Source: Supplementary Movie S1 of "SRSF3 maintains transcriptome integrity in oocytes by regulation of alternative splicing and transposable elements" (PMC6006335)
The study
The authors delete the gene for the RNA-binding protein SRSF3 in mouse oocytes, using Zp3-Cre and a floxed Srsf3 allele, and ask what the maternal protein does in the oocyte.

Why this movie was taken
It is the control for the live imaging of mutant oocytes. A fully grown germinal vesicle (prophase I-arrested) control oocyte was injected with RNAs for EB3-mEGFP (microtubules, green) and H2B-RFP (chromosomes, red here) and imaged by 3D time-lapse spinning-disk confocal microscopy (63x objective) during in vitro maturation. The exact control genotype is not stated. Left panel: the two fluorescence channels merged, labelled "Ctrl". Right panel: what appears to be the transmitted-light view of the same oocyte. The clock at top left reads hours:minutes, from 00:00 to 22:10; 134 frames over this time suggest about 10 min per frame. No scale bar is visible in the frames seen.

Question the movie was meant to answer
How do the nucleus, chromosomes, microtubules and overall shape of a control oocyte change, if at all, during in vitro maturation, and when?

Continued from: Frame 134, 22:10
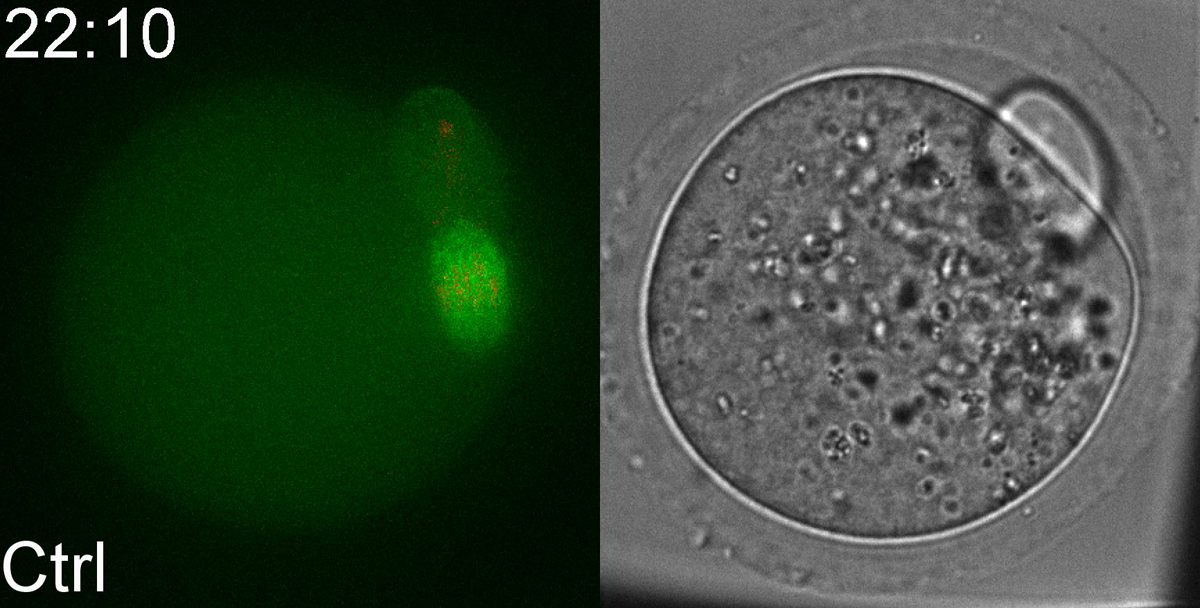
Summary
A fully grown mouse oocyte uses stored maternal products to turn CDK1 on, build an acentriolar spindle and divide asymmetrically. This oocyte began in prophase I; its nucleus moved off centre within 10 minutes, and its nucleolus was lost by 00:30, marking envelope breakdown. EB3-mEGFP foci, present from 00:10, gave way to a microtubule cloud by 01:40, presumably as chromatin-driven nucleation joined the organizing centres, and this became a barrel by about 04:20. Bivalents aligned provisionally at 06:00, scattered by 06:50 and held a ragged plate from about 07:40.

The chromosomes' off-centre start, about 0.3 of a radius out at 00:30, was followed by a slow outward movement of the spindle: its centre lay at about 0.4 of a radius at 03:40, 0.54 at 06:00 and 0.63 by 08:00, where it stayed until anaphase. Depth and rolling leave the mechanism open. Homologs separated by 10:50, and the polar body formed from 11:00 to 11:50. The egg entered meiosis II without an interphase nucleus, had a new microtubule array by 12:40, a bipolar spindle by about 15:40 and a plate from 19:20. It kept sister chromatids together through 22:10, consistent with Emi2-maintained arrest.

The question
The movie answers this clearly for one control oocyte, at about 10-minute resolution. The nucleus moves off centre, then breaks down near 00:30 (00:20 to 00:30). Chromosomes condense, align from about 07:40, separate by 10:50 and re-align from 19:20. Microtubules form foci, a cloud, then a meiosis I spindle, a central spindle (11:00) and a meiosis II spindle (12:40 to 22:10). The cell stays nearly round until it bulges at 10:50, then extrudes one small polar body (11:00 to 11:50).

The envelope is unlabelled, so its breakdown is inferred, and abscission is not demonstrated. Timing relative to release from arrest is unknown, and this control alone says nothing about SRSF3.

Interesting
The meiosis I spindle slid back and forth along the cortex, nearly parallel to it, then turned to steeply oblique between 10:40 and 10:50 and almost perpendicular by 11:00, while also moving about 25° around the cell. Anaphase may break a balanced cortical hold so that one chromosome set becomes anchored, as proposed for meiosis II from cortical attraction and furrow ingression (PMC8448345); in meiosis I, actin triggered by CDK1 inactivation can also push the spindle outward (PMC6168559). I am confident of the turn in projection, not of its cause. Actin imaging with 3D pole tracking, plus acute inhibition of myosin II, formins or Arp2/3, would test this.

The egg needed roughly seven hours after its new array appeared at 12:40 to hold a metaphase II plate. Sister-pair attachment may be slow, or imaging may have delayed it; confidence is moderate. Kinetochore labelling, cold-stable microtubule assays and less-illuminated controls would help.

The polar body built no spindle, flattened, rose into a dome by 19:20 and developed a sharper H2B-RFP spot by 22:10. It may lack enough CDK1 activity, or be degenerating. The contrast with the egg is clear, but its explanation is uncertain. A CDK1 sensor, membrane-integrity dye and caspase reporter could distinguish these.

